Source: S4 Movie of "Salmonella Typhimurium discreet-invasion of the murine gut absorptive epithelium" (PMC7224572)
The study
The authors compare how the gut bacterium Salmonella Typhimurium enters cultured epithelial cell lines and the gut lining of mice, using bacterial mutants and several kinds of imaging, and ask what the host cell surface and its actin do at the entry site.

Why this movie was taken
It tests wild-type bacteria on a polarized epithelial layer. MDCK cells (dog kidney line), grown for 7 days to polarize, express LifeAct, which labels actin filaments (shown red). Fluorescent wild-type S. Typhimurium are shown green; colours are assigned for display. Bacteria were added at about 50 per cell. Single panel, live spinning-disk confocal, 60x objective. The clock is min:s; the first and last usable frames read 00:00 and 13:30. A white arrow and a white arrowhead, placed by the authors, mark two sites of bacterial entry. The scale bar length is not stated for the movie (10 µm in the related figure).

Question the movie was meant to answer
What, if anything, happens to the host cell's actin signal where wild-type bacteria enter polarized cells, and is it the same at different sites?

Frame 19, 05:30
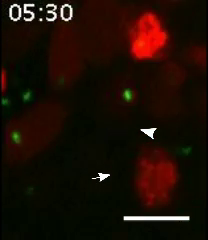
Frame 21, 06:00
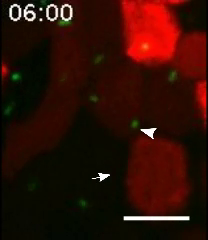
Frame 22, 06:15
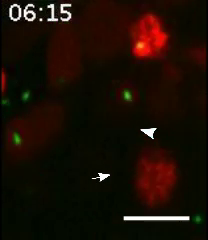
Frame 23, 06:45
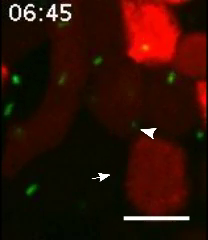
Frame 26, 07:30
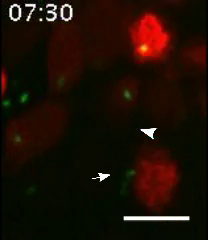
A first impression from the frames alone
A bacterium passes from the dome to a deeper level without a ruffle and changes from a rod to a compact spot, possibly sinking pole-first. Seen: the bacterium is a sharp short rod in apical views at 05:30-06:15 and dimmer apically at 07:30. At nearly the same place it is faint at depth from 08:00 and clear from 09:00-10:15. It is missing in the apical views at 11:45 and 12:45 but sharp at depth at 11:30, 12:00 and 13:00. Its deep profile is rounder than its apical one, while the neighbouring border bacterium stays rod-shaped in the same planes. Established: a rod viewed end-on looks round. Inference: it may have tipped upright and slid pole-first into or between cells with little actin remodelling, in contrast to the ruffle site. It is not one of the authors' marked sites. Weak LifeAct expression could hide a thin actin coat, and entry itself is not shown.

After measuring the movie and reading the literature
Unmarked bacterium goes deeper; pole-first not shown
One Salmonella on a dome-shaped kidney cell comes into focus at a deeper level without a large actin ruffle, but whether it entered the cell is unproven and its rounder look there does not show that it stood on end.

The tests that would settle this, a z-stack with known plane height, a membrane marker and a scored inside-outside stain, do not exist for this bacterium. All statements concern one bacterium in one movie; the one other movie tested showed no repeat.

The first reader saw it leave the apical dome of a weakly labelled MDCK cell, reappear deeper as a rounder spot, and suggested that it slid in pole-first with little actin.

The change of level is seen. It is bright apically at 05:30-06:15, dimmer at 07:30 and absent at 11:45 and 12:45, while its deep signal climbs from almost nothing at 06:45 to full by 10:15. The apical loss is partly plane choice, because the brightest frames are also the highest planes, and 4 of 4 tracked neighbours also gain deep signal. What drift explains poorly is the late gain in a deep plane whose cell outlines grow. Movement below the cell top remains the better account, at about 0.6.

The shape argument fails. The aspect ratio falls from about 1.45 to 1.14, but 2 of 2 comparison bacteria also look round in deep slices although Fig S6B shows them as rods. In S6B and after fixation the dome bacterium is oval or rod-like. A section through a tilted or short rod suffices; an upright rod drawn out by oblique optics is not excluded.

S6B shows a bacterium there in 7 of 7 infected panels, so replacement is unlikely. The fixed image lacks the white outside stain at this site. That favours entry, but it is my colour reading and antibody may not reach clefts.

No large ruffle forms, unlike at the arrow site. I tested a small local red excess. It exceeds random dim-cell points at 05:30-06:15 (1.65-1.86 against a maximum of 1.45), but those frames carry compression ringing; the cleaner 07:30 frame only equals the maximum, and the excess follows plane height. A similar patch suspected at the right border bacterium did not hold up. A transient actin bump is therefore possible but weak, about 0.13, and low LifeAct could hide a thin coat.

The paper already reports that 5.2% of 524 wild-type entries in these cells lack ruffles, describes sinking entry, and shows small structures on polarized MDCK cells. This is at most another likely case of that known kind. I found no report of pole-first entry in my searches, but this movie does not show it either.

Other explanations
1. Focus or cell-height change only (about 0.2). For: apical planes vary and the dome bacterium's brightness follows their height; 4 of 4 neighbours also gain deep signal. Against: deep outlines grow, the wrong direction for a surface bacterium to come into focus; red at the dome persists and rises in late apical frames (18.9, 26.5, 35.6), though those planes may be lower.
2. Upright, pole-first sliding (about 0.1). For: smaller deep footprint at equal peak brightness (s1 2.6 against 3.6 px), and the lowest aspect ratio among the dome and the three border/arrowhead bacteria. Against: oval/rod in S6B and after fixation; 2 of 2 comparison rods look round in slices. Not excluded: many S6B bacteria have an upper-right tail, so oblique optics could lengthen an upright rod.
3. In a junctional cleft, outside the cell (about 0.12, compatible with 2). For: near the border with the right-hand cell. Against: no white stain, and it overlies nuclear DAPI haze; antibody access is unknown.
4. Replacement by another bacterium (about 0.03): a bacterium is at the site in 7 of 7 S6B panels, though identity between panels is inferred.
5. Dome dropped in height (about 0.05): dome red persists.

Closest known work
Nearest: PMC7224572 (source paper, opened). Same: ruffle-less wild-type entry in this very field, and "sinking" entry. Left as new: only the slice-by-slice level and shape record of one unmarked bacterium, whose entry is not proven.
PMC10018140 (opened by keyword passages). Same: live LifeAct imaging of Salmonella on polarized cells. Differs: SopE-driven microvilli loss and ruffles; nothing on ruffle-free or pole-first entry in the passages read.
Abstract openings only: PMC11183102, PMC6863815, PMC3406100, PMC5023170, PMC5862521; none mentions pole-first sinking.

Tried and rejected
- First arrowhead fit locked onto the white arrow; redone with it masked.
- Dome versus arrowhead brightness as a focus test: Spearman -0.26, p=0.42, n=12, uninformative.
- Centroid shift with brightness (r=0.94) as proof of tilt: rejected; same direction as the tail common in S6B.
- Red ring against cell centre (1.7-2.0) as proof of a local actin patch: weakened by the null test and by plane height.
- Left-cell bacterium as ring control: 1.23-1.37 in frames 9-26, so a moderate excess also occurs at another bacterium.
- Right border bacterium as a second case: not supported.
- Matched apical planes 9 and 40 as decisive against drift: weakened, since the strongest apical signals all come from higher planes.
- S5: brightness against cell area rho -0.25 after frame 61, shape none.

